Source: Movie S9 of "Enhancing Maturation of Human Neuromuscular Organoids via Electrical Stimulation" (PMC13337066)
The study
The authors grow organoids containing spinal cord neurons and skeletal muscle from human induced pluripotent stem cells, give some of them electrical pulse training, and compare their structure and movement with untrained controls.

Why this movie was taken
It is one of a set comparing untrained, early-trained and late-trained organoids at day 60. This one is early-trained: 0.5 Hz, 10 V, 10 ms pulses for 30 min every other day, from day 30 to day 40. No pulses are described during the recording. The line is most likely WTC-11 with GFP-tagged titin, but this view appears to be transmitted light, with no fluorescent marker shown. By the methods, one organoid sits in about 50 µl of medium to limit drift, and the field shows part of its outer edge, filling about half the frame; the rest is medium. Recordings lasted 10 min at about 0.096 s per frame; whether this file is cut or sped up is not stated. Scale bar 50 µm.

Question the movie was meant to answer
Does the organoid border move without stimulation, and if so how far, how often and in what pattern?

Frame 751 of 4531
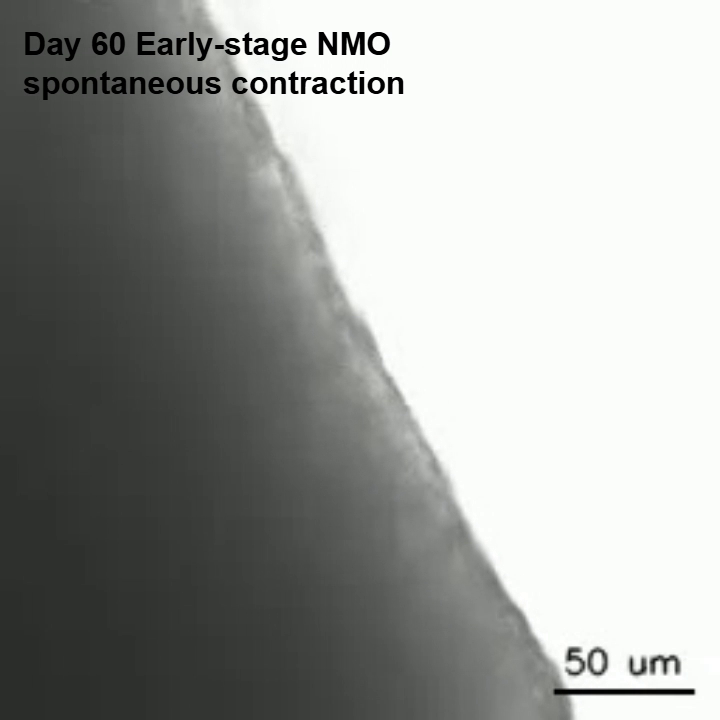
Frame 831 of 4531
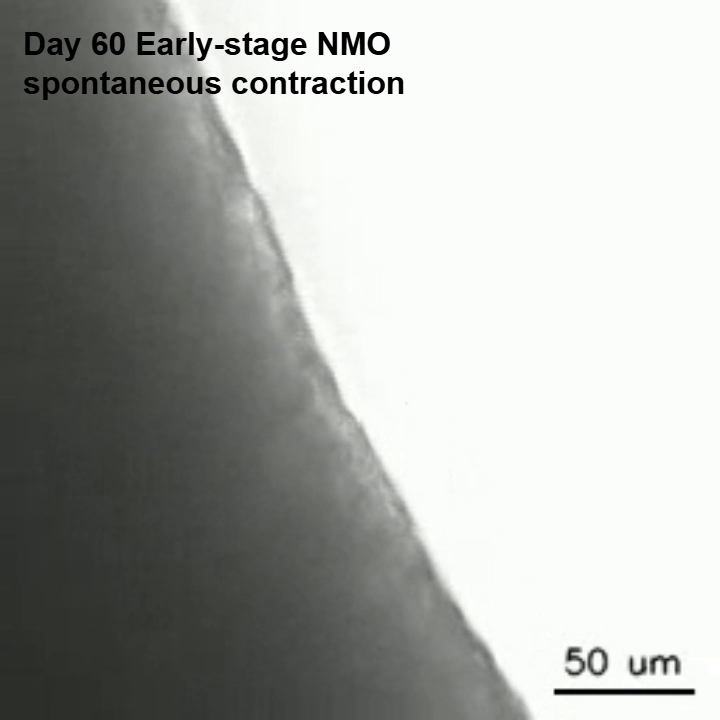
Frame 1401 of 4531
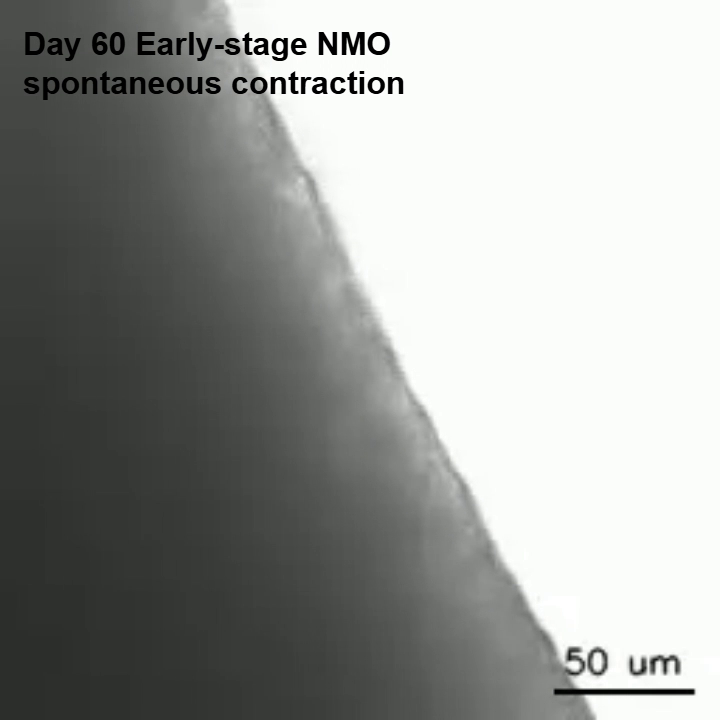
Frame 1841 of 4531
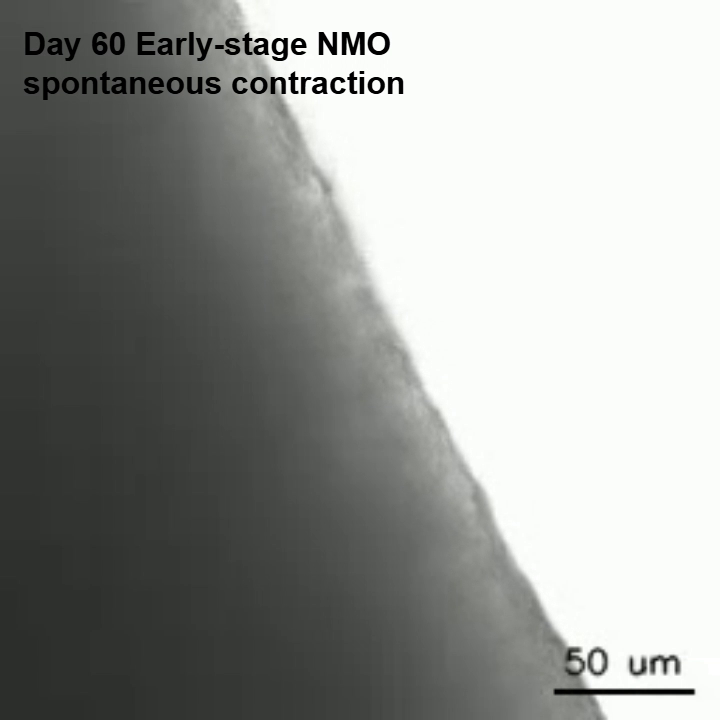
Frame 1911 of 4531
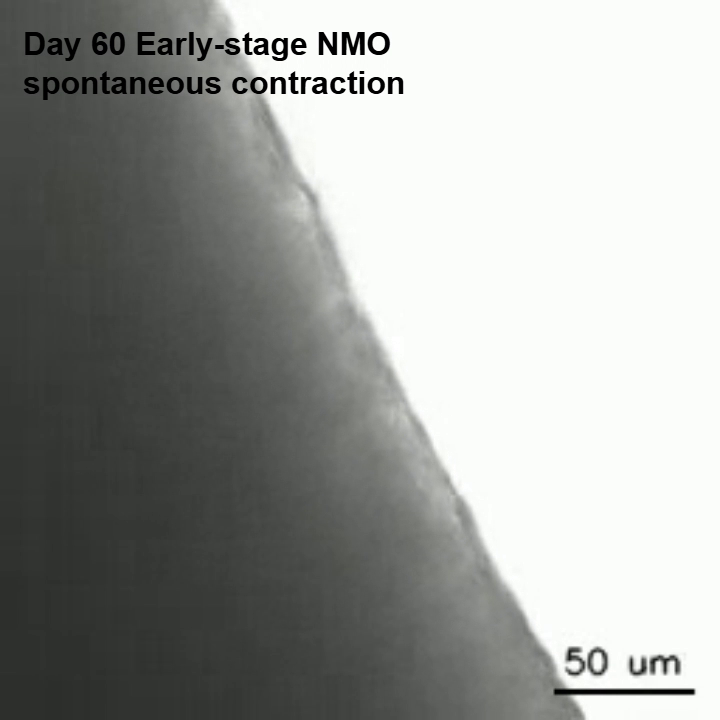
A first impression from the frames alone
Spontaneous bursts come sooner while displacing the border less. Tracked displacement falls from about 85 to 70, 45, 20 and 15 µm, while intervals shorten from about 104 to 95, 67 and 61 s (if frame spacing is 0.096 s). The contact sheets show the extremes: the border is far inside and concave at frame 777, clearly retracted at 2848, and nearly at rest at 4211. In bursting neural networks, a burst that starts before resources have recovered is usually smaller, and a larger burst is usually followed by a longer silence. Both rules fit here. They cannot be separated because size and interval both change steadily with time. Rising excitability with muscle fatigue, or slow warming or medium change on the stage, would also fit. The background predicts movement but not this trend.

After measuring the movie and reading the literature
Five contractions come sooner and get weaker
In one recording of one lab-grown nerve-and-muscle organoid, five large spontaneous contractions became smaller and more closely spaced, but none of five other recordings showed the full pattern and its cause cannot be told from the movie.

Three tests that a causal claim needs could not be run: a neural or calcium signal, bursts evoked at set delays, and replicates of early-trained organoids. What follows is one trend in one organoid.

The organoid contracted strongly five times without stimulation. The border pulled in by about 83, 64, 40, 21 and 16 µm, and four brightness thresholds agree. Displacement summed over time roughly halved at each event, about 21-fold overall, while the gaps shortened from 1080 to 984, 704 and 640 frames. In seconds that is 104 to 61 or 142 to 84, depending on how the 6222-frame recording became this file. The fall is far beyond tracking noise and visible by eye. The observation stands for 5 of 5 large events, with limits. Only every eighth frame was available, so events 1 and 2, or 4 and 5, could swap rank by peak. Contractions were briefer at the end than at the start but not at every step. A small movement near frame 585 breaks the series if it is counted.

The first reader suggested that bursts starting before recovery are smaller, and that larger bursts buy longer silences. Size does correlate with both gaps, but four pairs that all change with time cannot separate this from a simple trend. Where a recovery rule was measured, in cortical cultures, it saturates, and such a curve cannot make size fall faster than the gap. Here gaps went to 0.91, 0.72 and 0.91 of the previous one while summed displacement went to 0.47, 0.53 and 0.45. The rule survives only with a dead time or a steep step from neural burst to movement. A slow change of state, with excitability rising as muscle or burst output falls, is my best guess at about 45%. In mouse spinal cord, blocking the sodium pump makes bursts faster and smaller together, so the pairing needs no recovery rule.

The border crept outward in 6 of 6 movies. Settling could reduce displacement but would not bring bursts forward. Stage warming is not favoured, since recording was in an incubated chamber two hours after a medium change.

The full pattern appeared in 0 of 5 other movies, none from this training group. S13 resembles it in part; S8, S10 and S16 do not. Figure 1g probably plots a trace of this kind, but no figure could be opened, and the text I read does not discuss change within a recording. What remains is a caution that in this recording a ten-minute average hides a large change.

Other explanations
1. Depletion and recovery, as the first reader proposed (about 20%). For: size correlates with the preceding gap (r = 0.97) and the next gap (r = 0.98), n = 4 each; a preceding-interval rule exists in cortical cultures. Against: inseparable from time. A saturating curve from zero, A(1-exp(-at)), requires size ratios no smaller than gap ratios; measured peak ratios 0.63, 0.48, 0.76 and integral ratios 0.47, 0.53, 0.45 against gap ratios 0.91, 0.72, 0.91, 3 of 3 against, with the sampling caveat on peaks. It survives with a dead time near 500 frames or a steep neural-to-movement step. The small movement at frame 585 shortly before the largest contraction is also against it unless such twitches deplete nothing. The deciding test, evoked bursts at set delays, cannot be run. 
2. Mechanical change, the organoid flattening or sticking as it settles (about 15%). For: slowing outward creep. Against: does not predict shorter gaps; S8 creeps more and its two events do not shrink. 
3. Chance order in an irregularly active organoid (about 20%). For: chance of four gaps in falling order is 1/24, the trend was picked after viewing, 1 organoid, 0 of 5 full repeats, frame-585 twitch. Against: near-geometric fall of the integrals. 
4. Tracking artefact: under 2% for the overall trend; four thresholds agree and the retraction is visible.

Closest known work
Nearest opened: PMC3240185 (opened in full), rat cortical cultures: preceding interval best predicts network burst length, with saturating recovery. Same: size-interval link. Differs: electrical bursts, no muscle, no steady trend reported. 
PMC5296784 (opened in passages), neonatal mouse spinal cord: ouabain raises burst frequency and lowers amplitude. Same: faster with smaller. Differs: drug-driven, no organoid. 
PMC7340840 (opened in passages), chick spinal episodes: interval and duration under transmitter block; no untreated trend like this in what I read. 
PMC13337066 (source, opened in passages): amplitude and activity per recording. 
PMC6762295 (tried, not in the open collection): cited in PMC3240185; a lead only. 
PMC7198714, PMC8346474, PMC7064368: listings only. 
Left as new: only that the paired trend occurs once in the movement of a human neuromuscular organoid.

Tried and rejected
Four brightness thresholds, border drift, and an area measure as well as edge position: the overall trend stays. Sampling bounds: weaken adjacent peak ranks. Strictly shorter duration at every event: not supported. Repeat in five other movies: not found in full. Simple saturating recovery: too shallow. Intermediate frames and figures: unavailable. Searches found no organoid report of the paired trend; they match titles and abstracts only.

